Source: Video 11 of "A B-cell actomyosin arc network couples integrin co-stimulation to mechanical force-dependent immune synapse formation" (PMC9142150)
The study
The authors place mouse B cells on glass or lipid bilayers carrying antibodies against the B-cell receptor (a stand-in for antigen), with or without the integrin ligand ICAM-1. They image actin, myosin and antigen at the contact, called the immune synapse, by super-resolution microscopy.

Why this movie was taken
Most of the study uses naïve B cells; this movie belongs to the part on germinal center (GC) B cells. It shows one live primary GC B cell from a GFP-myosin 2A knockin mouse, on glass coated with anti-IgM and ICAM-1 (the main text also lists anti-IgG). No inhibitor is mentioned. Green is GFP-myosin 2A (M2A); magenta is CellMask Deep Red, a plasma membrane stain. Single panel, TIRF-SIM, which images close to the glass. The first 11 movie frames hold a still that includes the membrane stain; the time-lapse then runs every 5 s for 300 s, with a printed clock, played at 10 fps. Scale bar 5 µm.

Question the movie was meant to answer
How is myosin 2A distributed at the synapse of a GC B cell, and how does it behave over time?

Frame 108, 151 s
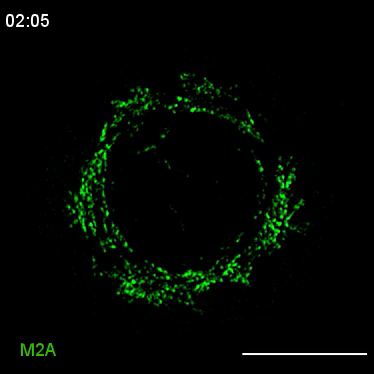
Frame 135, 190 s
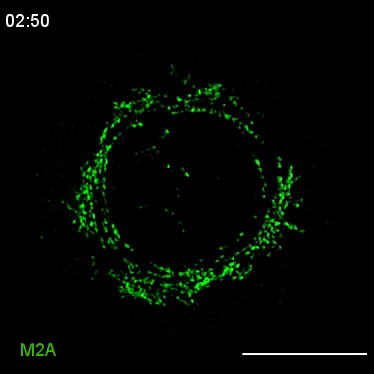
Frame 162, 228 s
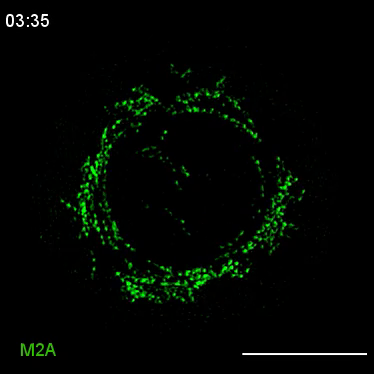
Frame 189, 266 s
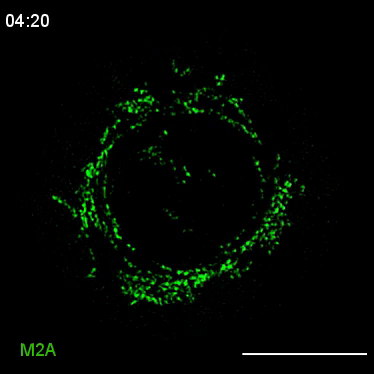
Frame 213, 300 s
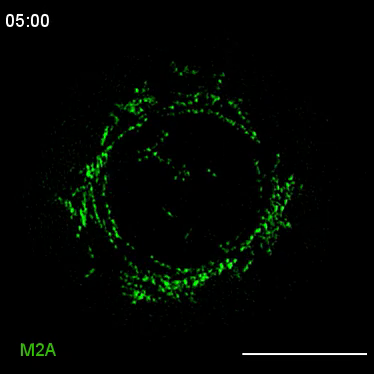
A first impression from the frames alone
Myosin 2A recurs at the same central sites and accumulates there while the ring dims. Seen: central segments fade and brighten at different times near earlier positions (lower segments recover by about 02:35 and again by 03:35). The upper left row and oblique row gain signal to the end, and earlier measurements put central signal four- to fivefold above 00:00 while the ring dims. No puncta visibly travel in from the ring. Known: the canonical arc synapse has an actin-poor center, and bipolar filaments need actin to stay in place. Inference: this GC B cell may keep or build a second, non-arc actin scaffold in the center that recruits myosin locally, perhaps for central force on antigen. Asynchronous changes argue against a whole-cell focus shift, but local membrane movement into the TIRF field remains possible.

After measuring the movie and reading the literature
Myosin builds up on sparse central tracks
In the one germinal center B cell filmed, the motor protein myosin 2A increases over five minutes on a few nearly stationary tracks in the middle of the contact while the surrounding ring fades, but repeated return to the same spots is not shown beyond lasting tracks that flicker, and other B cells in the same paper show similar sparse central myosin.

Two things went against the finding. First, repeated return to the same points is not demonstrated. When a new spot had to appear where it had been truly dark for 30 s, 3 of 9 reused an earlier site; chance along the existing tracks is already 39%. My looser count, 16 of 36 against 8%, mostly reflects spots flickering on lasting tracks. Second, the tests that would settle the cause, actin, a membrane time-lapse and bleaching in this cell, cannot be run.

What remains is a build-up in one germinal center B cell. Inside the myosin ring lie a few short rows of myosin 2A. Their summed signal rises 2.5-fold, not four- to fivefold, with a trough near two minutes, while the ring loses 38%. Five of six central sites end brighter; one disappears. Background subtraction and ring-scaled thresholds do not remove the rise, and empty central pixels scarcely brighten, although noise outside the cell grows. The rows hardly move and are separated from the ring by a dark gap; one faint filament does creep inward. Ring dimming may be bleaching, so the data do not show myosin passing from ring to centre.

Is it special to germinal center cells? Probably not. In the naïve cell of Video 6, central myosin spots sit beside F-actin 1.7 times brighter than the central mean, above all 65 rotated controls, but 86% of detections belong to one focus, and that centre shows no net build-up. Sparse central myosin is pictured in a second naïve cell and an A20 cell, while another naïve cell has almost none. Both germinal center cells in Figure 7A show it, with central actin foci. The authors discuss only the arcs. Of three other movies opened, one shows the sparse persistent pattern and none the build-up.

The nearest paper I opened reports active myosin IIa near actin foci and fibres in naïve B-cell synapses; another shows central actin foci in germinal center cells. Only the live rise in one cell is left as new.

I infer local turnover of myosin on ordinary, lasting central actin (about 65%). The main rival, central membrane settling towards the glass (about 22%), fits five sites rising together but not the sixth going dark. A new scaffold built by this cell, or force on antigen, is untested. Interest is low.

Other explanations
1. Central membrane slowly approaching the glass, lifting an existing cortex into the TIRF field: about 22%. For: 5 of 6 sites rise after the 110-135 s trough; a single noisy membrane still, none later. Against: 1 of 6 sites goes dark meanwhile and empty centre hardly rises, but sparse filaments give little haze, so local movement stays open.

2. Delivery from the ring: about 6%. For: paper reports centripetal myosin flow; ring inner edge moves in about 4 px; 1 faint filament creeps inward. Against: static central bands and a dark gap.

3. Display scaling or SIM artefact: about 5%. For: rising outside noise, peak at 255 in every sampled frame. Against: pedestal, ring-threshold and dSMAC controls, opposite changes in one field. Ring dimming by itself may be bleaching plus spot loss; transfer from ring to centre is not shown.

4. GC-specific central force scaffold: about 2%. For: central actin foci in GC cells. Against: sparse central myosin in naïve and A20 cells; no antigen or force measured.

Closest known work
Nearest: PMC6917489 (Roper 2019, opened): naïve B-cell synapses with actin foci, linear filaments and active myosin IIa near them, mostly not overlapping the brightest actin. Same: sparse myosin beside central actin. Differs: fixed phospho-myosin stain, no integrin ligand, naïve cells, no myosin time course. Left as new: only a live record, in one GC cell, of central myosin rising 2.5-fold while the ring falls 38%.

PMC9142150 (source, opened): central M2A pictured, arcs described.
PMC8236648 (opened): stable and unstable central F-actin foci in GC cells; actin, not myosin, in the passages returned.
PMC6599028 (opened): central protrusive actin patches, pulsatile myosin II.
PMC5560663 (opened): T-cell pSMAC arcs; no central myosin in passages returned.
Abstracts only: PMC13400755, PMC9047714, PMC5986709. Nowosad 2016 and Kwak 2018 seen only as cited.

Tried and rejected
First central mask left out the brightest structures and gave a false 1.7x; replaced. Drift and duplicate/spliced frames rejected. Pure display gain rejected. Wholesale inflow rejected by kymographs that do detect a moving filament. Loose recurrence count (16/36) withdrawn as proof of same-site return after the strict darkness test with an on-track chance level (3/9 vs 39%). That on-track null uses tracks from the whole movie and only 9-17 events, so it is weak as well as negative. Membrane correlation over time cannot be run (one still).

